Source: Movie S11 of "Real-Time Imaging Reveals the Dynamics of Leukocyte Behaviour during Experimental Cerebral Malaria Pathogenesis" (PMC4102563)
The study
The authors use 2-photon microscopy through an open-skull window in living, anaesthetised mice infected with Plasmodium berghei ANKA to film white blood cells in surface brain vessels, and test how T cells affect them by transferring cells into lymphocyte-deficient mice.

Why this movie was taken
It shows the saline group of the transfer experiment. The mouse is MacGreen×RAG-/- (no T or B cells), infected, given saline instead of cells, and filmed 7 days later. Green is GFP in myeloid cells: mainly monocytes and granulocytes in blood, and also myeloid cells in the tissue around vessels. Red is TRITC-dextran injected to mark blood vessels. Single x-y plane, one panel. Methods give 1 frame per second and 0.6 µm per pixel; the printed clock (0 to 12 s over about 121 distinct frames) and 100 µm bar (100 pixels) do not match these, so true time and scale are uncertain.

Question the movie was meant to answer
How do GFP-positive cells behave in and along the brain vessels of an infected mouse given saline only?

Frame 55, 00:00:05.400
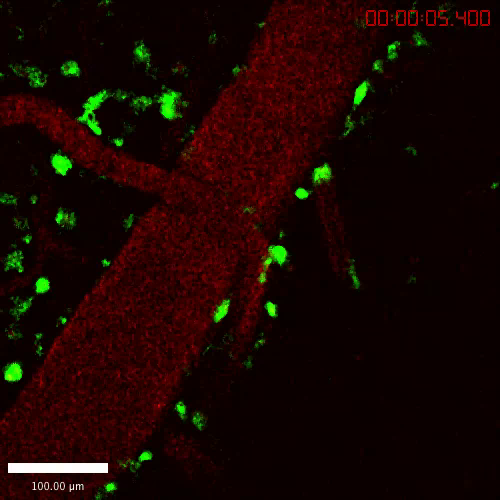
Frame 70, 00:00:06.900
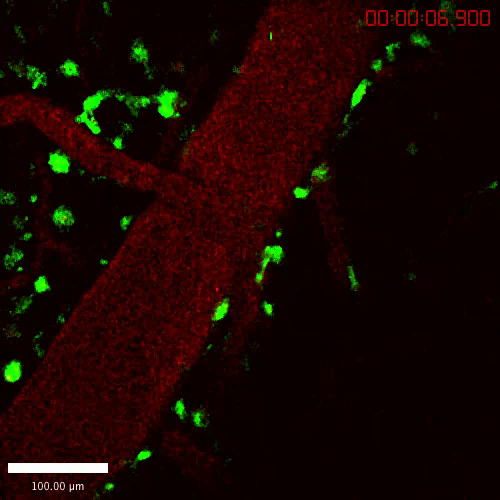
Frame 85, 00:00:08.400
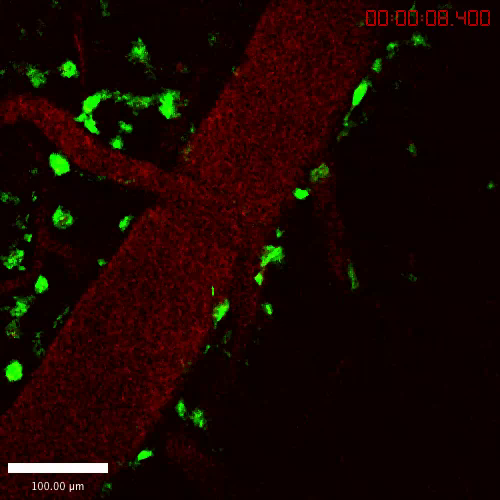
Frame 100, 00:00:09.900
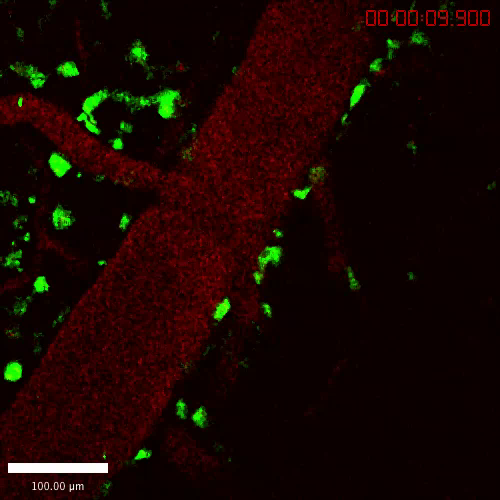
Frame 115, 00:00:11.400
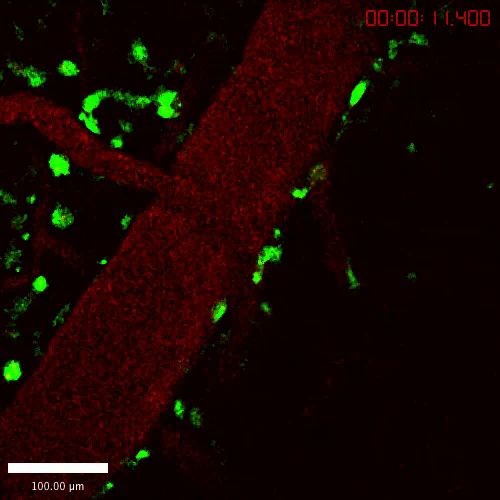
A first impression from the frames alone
Stretched tracer streak, then stretched GFP streak, in one small channel may reveal its flow direction. Seen: at frame 76 a sharp, thin dextran-bright line runs along much of this channel. At frame 90 a GFP streak fills nearly its whole length, roughly 90 µm by the printed bar, between the two stationary end cells. Both are absent in the other sampled frames. Inference: in a raster scan, an object is stretched this far only if it moves with the slow scan axis at nearly the scan speed; moving against it shortens the image. If lines are scanned from mouth end to far end, both objects moved away from the large vessel. That would be unexpected for a tributary draining into a venule, so the large vessel could be arterial, or the channel may only pass beneath it. A train of cells, or a resident process briefly in focus, could also give a filled channel.

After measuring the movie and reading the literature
Two streaks reveal flow in one vessel
Two one-frame streaks in a small brain vessel are real and are best read as passing blood-borne objects stretched by the microscope's scan, but the scan probably runs right to left, so they were probably moving toward the large vein, as is normal, and not away from it.

Direction here is inferred: no scan metadata, line scan or z-stack exists, and the claim concerns two events in one channel.

A small dextran-filled vessel beside the large vein carries both events. In frame 76 a one-pixel-wide red line follows its right edge; in frame 90 a green streak fills about 83 pixels of its length. Neighbouring frames show neither, and the file's second half repeats the first, so each was seen once in 121 frames. The observation stands.

The physical idea is sound. A laser that sweeps along with a moving cell stretches its image; opposing motion shortens it (PMC6610068). The first reader assumed a vertical sweep. Instead, tissue jitter is shared along image columns (0.35), not rows (-0.08), so the slow sweep is horizontal.

Which way? Periodic tissue motion, probably breathing, provides a clock. In S11 alone a right-to-left sweep needs an 8% pause between frames and fits well (chi2 4.3, four values); left-to-right needs 40% and fits badly (36.0). Adding S12 and S13 gives 8.7 against 39.7 for nine partly dependent values. A cruder power test separated them only weakly. S12 is a control: its cells travel right in the main vein and up its branch, and 39 of 54 tilted slits lean as a right-to-left sweep predicts. Branch slits were uninformative, 6 against 5. That branch, oriented like our channel and flowing up-left, has two similar long red streaks. S1 and S2 had none.

In simulation only motion with the sweep gives a long streak parallel to our channel, though the simulated streak is wider than the real one. The objects therefore probably moved up-left, toward the large vessel, as in a tributary. Whether the channel joins that vessel or passes beneath it is untested, as is whether the thick green streak was one cell or a train.

The paper already describes streaks. Figure 5A shows this field and leaves the channel unmarked; Figures 2, 4, S7, S8 and S9 and both tables do not treat it. Its branch arrow agrees with 18 of 23 tilted slits. Its large-vessel arrow does not: 12 of 16 lean the other way (p 0.08), 7 of 7 to 10 of 12 under stricter rules, red objects 7 of 9 (p 0.18). If that arrow is right, the sweep is reversed and the first reader's direction is correct; I give this 15-20%. Otherwise the arrow may be an annotation error. The finding is a known imaging effect revealing ordinary blood flow.

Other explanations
1. Flow away from the large vessel, arteriole or crossing vessel (first reader): about 15-20%. For: Fig 5A's large-vessel arrow points down-left; with the S11 lumen tilt (12 positive, 4 negative) that would need left-to-right scanning. Against: the jitter timing, the S12 calibration, and Fig 5A's own branch arrow, which with the branch tilt (18 of 23 negative) needs right-to-left. The two arrows cannot both match the tilts.
2. A resident GFP process briefly in focus: about 7%. Against: absent in all other frames viewed, inside the dextran channel. For: the thickness of the streak. No z-stack to exclude it.
3. A train of cells or an elongated cell: about 25%, a variant of the best explanation; untested, and direction is unchanged.
4. Line noise, splice or compression fault: under 2%; each streak is oblique, follows the channel and is in one colour.
5. The red line lies in a capillary alongside the channel: about 15%; it follows the right edge into the thin far cell.
Not decided: whether the channel joins the large vessel or passes beneath it.

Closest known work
Nearest: PMC6610068 (opened, passages): apparent cell size = real size x Vscan/(Vscan - Vcell); stretched when scanning with flow, shortened against it. Same principle; it uses dedicated line scans, here it is the slow axis of whole frames. PMC3539661 (opened, passages): same kind of brain imaging; free leukocytes appear as 'streaks', vessels classed as artery or vein by diverging or converging branches; no scan-shape analysis in the passages read. PMC4102563 (source, passages read). PMC9022085, PMC3383695 (search summaries only, not opened): line-scan velocity methods. Left as new: only the direction read-out for this field and a possible arrow error in Fig 5A.

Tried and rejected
Row-order jitter test assuming a vertical slow axis: weak and ambiguous. Frame-boundary continuity: confounded because the right fifth of the image has little texture; not used, although it leaned right-to-left. Lumen texture autocorrelation: symmetrical, no direction. Single-peak jitter spectrum with free dead time: either direction fits, so several peaks were required. The chi2 in a check used the low-gap error for every option, which understated the misfit of left-to-right (19.6); a check corrects it (39.7). S2 jitter: slow drift dominates. First cross-correlation for S12: dominated by slow crawling, replaced by along-vessel projections. S11 red objects in the branch: 0-1 per threshold, no test possible. GFP-threshold hits at frames 108 and 111: the far thin cell changing shape. One script failed partway and was rerun.

